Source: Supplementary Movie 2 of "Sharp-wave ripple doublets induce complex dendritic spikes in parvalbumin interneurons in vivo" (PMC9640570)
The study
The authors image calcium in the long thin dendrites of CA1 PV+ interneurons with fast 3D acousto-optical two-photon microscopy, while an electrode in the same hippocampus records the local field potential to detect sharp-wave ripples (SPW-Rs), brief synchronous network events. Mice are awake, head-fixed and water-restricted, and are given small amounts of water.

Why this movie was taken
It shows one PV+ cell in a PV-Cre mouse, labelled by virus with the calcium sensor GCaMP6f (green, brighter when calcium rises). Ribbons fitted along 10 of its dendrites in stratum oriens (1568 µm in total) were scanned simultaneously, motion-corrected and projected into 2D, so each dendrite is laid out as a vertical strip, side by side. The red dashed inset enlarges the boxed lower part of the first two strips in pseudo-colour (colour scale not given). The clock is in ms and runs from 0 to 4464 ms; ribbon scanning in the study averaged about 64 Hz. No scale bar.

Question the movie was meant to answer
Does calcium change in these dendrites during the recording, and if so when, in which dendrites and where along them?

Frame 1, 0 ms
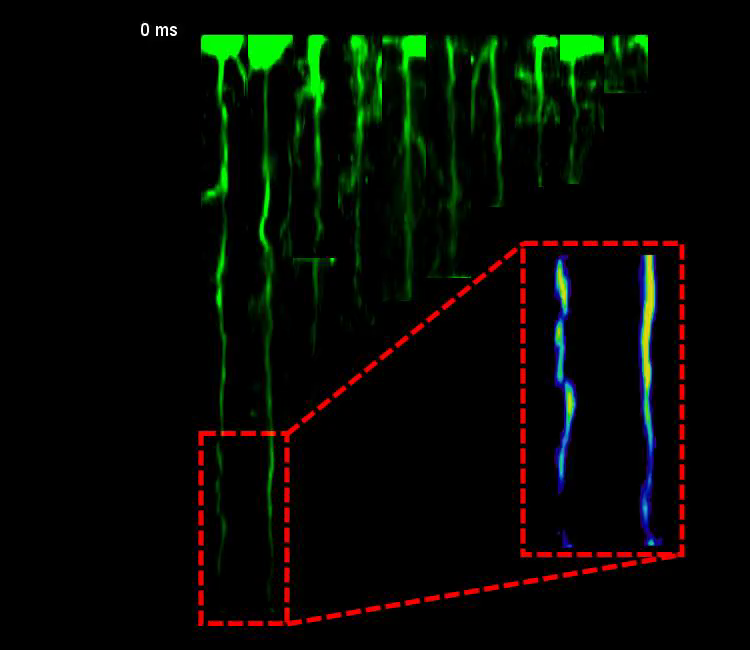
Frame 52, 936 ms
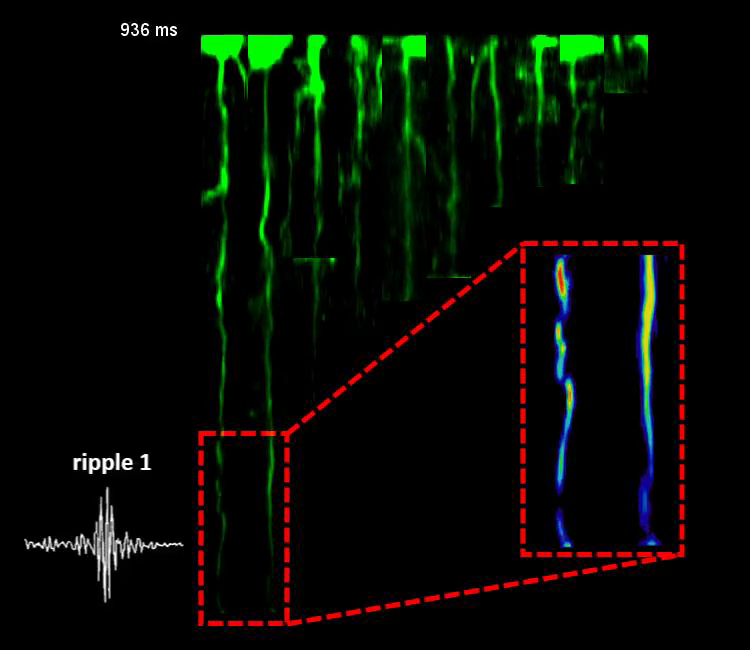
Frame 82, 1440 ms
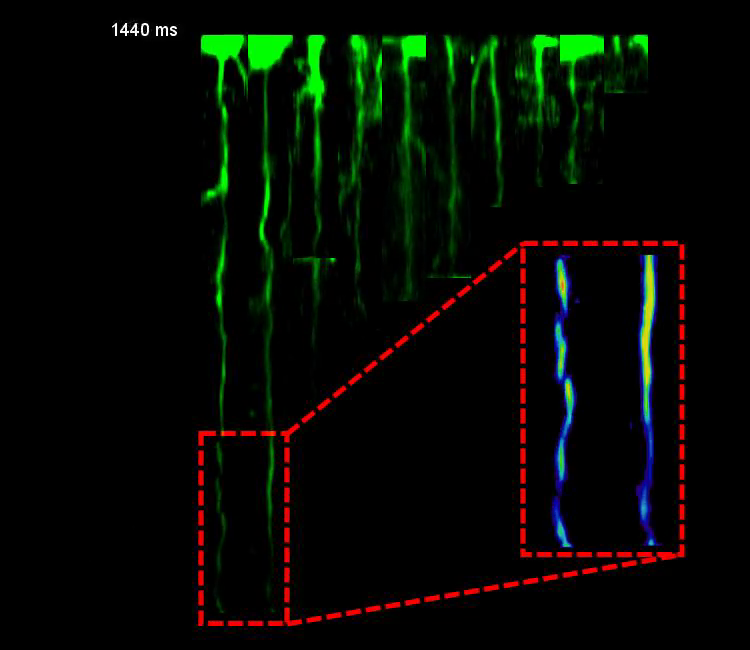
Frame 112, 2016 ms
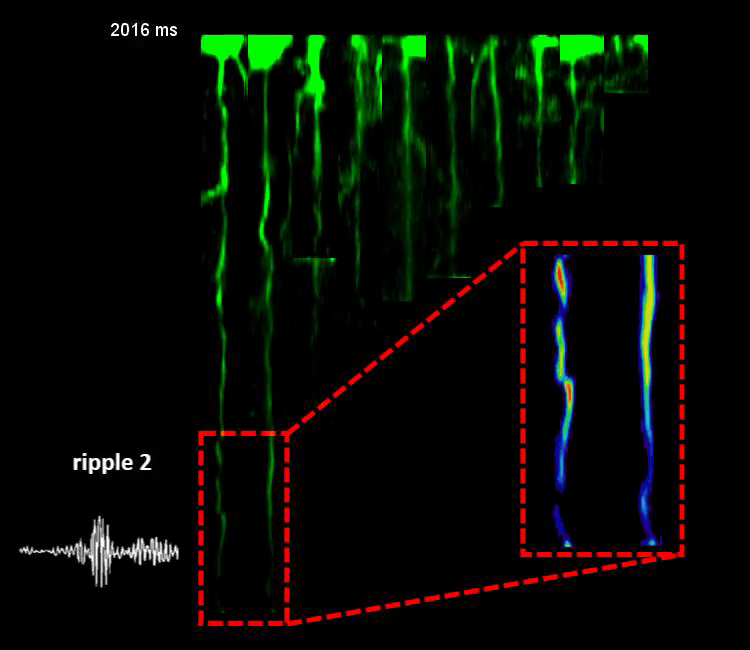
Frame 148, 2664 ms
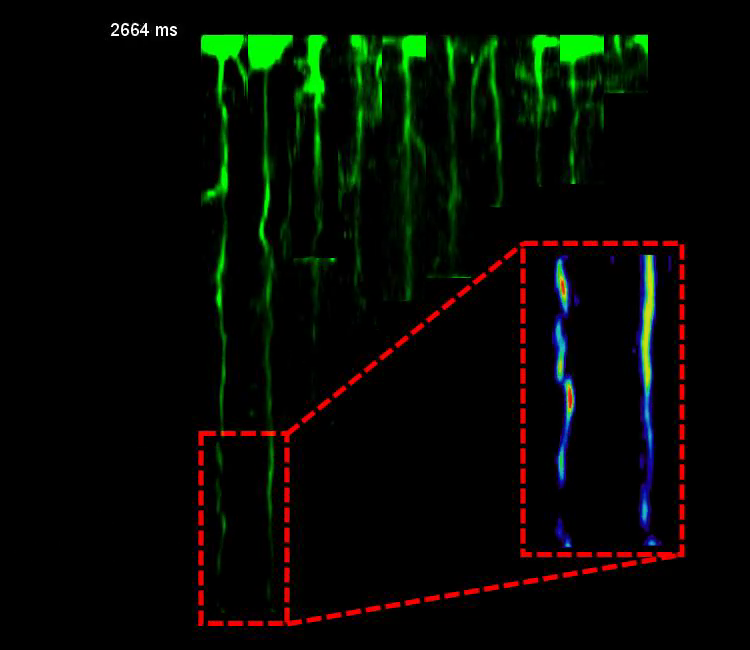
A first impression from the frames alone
The two ripples recruit different parts of the same short segment. Seen: the terminal stretch gains about as much signal at both ripples, the second patch about one and a half times as much at ripple 2, and the first and third patches about four and five times as much. Inference: a stereotyped all-or-none event should scale the sites more uniformly, so different sets of active synapses, perhaps from different pyramidal-cell assemblies, are plausible. A larger event spreading further or sensor nonlinearity could contribute. Two events make this tentative.

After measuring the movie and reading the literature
Two ripples light up one dendrite differently
In one dendrite of one inhibitory cell, two brain ripples about a second apart raised calcium equally at the tip, but the second raised it several times more in patches nearer the cell body, as the paper's own figures already show.

The cause cannot be tested in this movie: there are two ripples, one dendrite and no recorded pyramidal cells. What can be tested is whether the far end of this dendrite responds to both ripples with one shape, and it does not.

The tip gains about as much calcium signal at each ripple (ratio 0.87). The second patch gains 1.6 times as much at ripple 2, the first 3.5 times, and the third between 6 and 12 times, depending on how the dendrite's apparent movement is corrected. The pseudo-colour inset gives the same order. A single profile scaled by event size is rejected against the recording's own drift, raw and after two kinds of realignment. Dendrite 2 shows no event. The movie replays one recording four times, so this is one pair of events.

Some measurements soften the picture. The third patch's response to ripple 1 is within noise, so whether it was silent or weak is unknown, and its ratio is poorly fixed. By peak brightness, the second patch grows 2.8 times rather than 1.6, and the stretch below the third patch does not rise clearly at ripple 1. The tip lies at the end of the scanned ribbon and its resting signal is near the display floor. Display clipping is excluded; saturation of the sensor at the tip is not.

I favour hot spots driven to different degrees by successive ripples, combined with a larger second event (65%). The drawn LFP of ripple 2 carries a second burst some eleven cycles after the first, resembling the paper's doublets, which evoke almost threefold larger responses than single high ripples. A larger event crossing site-specific thresholds with a tip near its ceiling is the main rival (25%). It fits less well because the paper's average doublet enlarges the distal end too, and here the tip did not grow. Different pyramidal-cell assemblies remain a guess.

None of this is new relative to the source. Fig 2b plots these two ripples region by region in this dendrite, with the same contrast between middle-distal and terminal regions, and Fig 1i shows a short spot followed by a longer wedge. The text says that hot-spot location and amplitude varied between successive ripples and attributes it to varying input. What I add is a number for each site and a formal rejection of one scaled profile for this single pair. Recurrence of profiles, and their link to assemblies, needs many ripples with simultaneous pyramidal-cell recording.

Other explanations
1) Same inputs, larger event with site-specific thresholds and a tip near its ceiling: about 25% as the whole account, and a likely contributor. For: second LFP burst; doublet responses 2.92 times high-ripple ones; Fig 1i wedge. Against: in the paper's doublet average (Supp. Fig 12e) the second event is larger at the distal end too, whereas here the tip does not grow; ripple 1 is clear at patch 2 and tip but weak in patch 3 between them (this last point is soft, see numbers).
2) Display or sensor nonlinearity: display clipping rejected (tip maximum 82 of 255; patch 3 touches 252 in 0.03% of pixels, and clipping would shrink its ratio). Sensor saturation at the tip is not excluded; the authors' control used somatic spike bursts. About 5% alone.
3) Motion or focus: estimated shifts of dendrite 1 are 2-4 px at the events, up to 6 px for patch 3 at ripple 1, and none for dendrite 2; brightness changes can mimic shifts. Realignment halves patch 3's ratio but leaves the mismatch. Focus change or the tip moving at the ribbon's end cannot be tested. About 5%.
4) Noise: scaled-template null rejected; patch 3 at ripple 1 is not distinguishable from noise.
5) Residual calcium: the tip is still raised before ripple 2 (44 to 93); its own-baseline ratio is about 0.6, which strengthens the contrast but could also mean a tip not recovered.

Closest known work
Nearest: PMC9640570 itself (opened): same recording plotted, same variability, same input-based explanation. Left as new: only the per-site ratios and a formal rejection of one scaled profile for this pair. PMC6428725 (opened by keyword): awake CA1 oriens interneurons show local dendritic calcium events, variable within a cell; the passages returned do not compare ripples. PMC11785373 (opened by keyword): supralinear dendritic integration in other interneurons; cites Chiovini 2014 (Neuron), which I did not open. PMC8196201 (abstract only): clustered input to place cells, not PV cells.

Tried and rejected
Loops as repeats: copies. One spatial profile scaled by event size: rejected raw and after two kinds of realignment. Display clipping: rejected. Motion as sole cause: disfavoured. My draft claims that patch 3 was nearly skipped and that the reader understated it: withdrawn as firm claims, since the ratio falls to 6.4 with per-patch realignment, near the reader's five. Inset decodings with wrong crop and wrong row bins: corrected in a check.

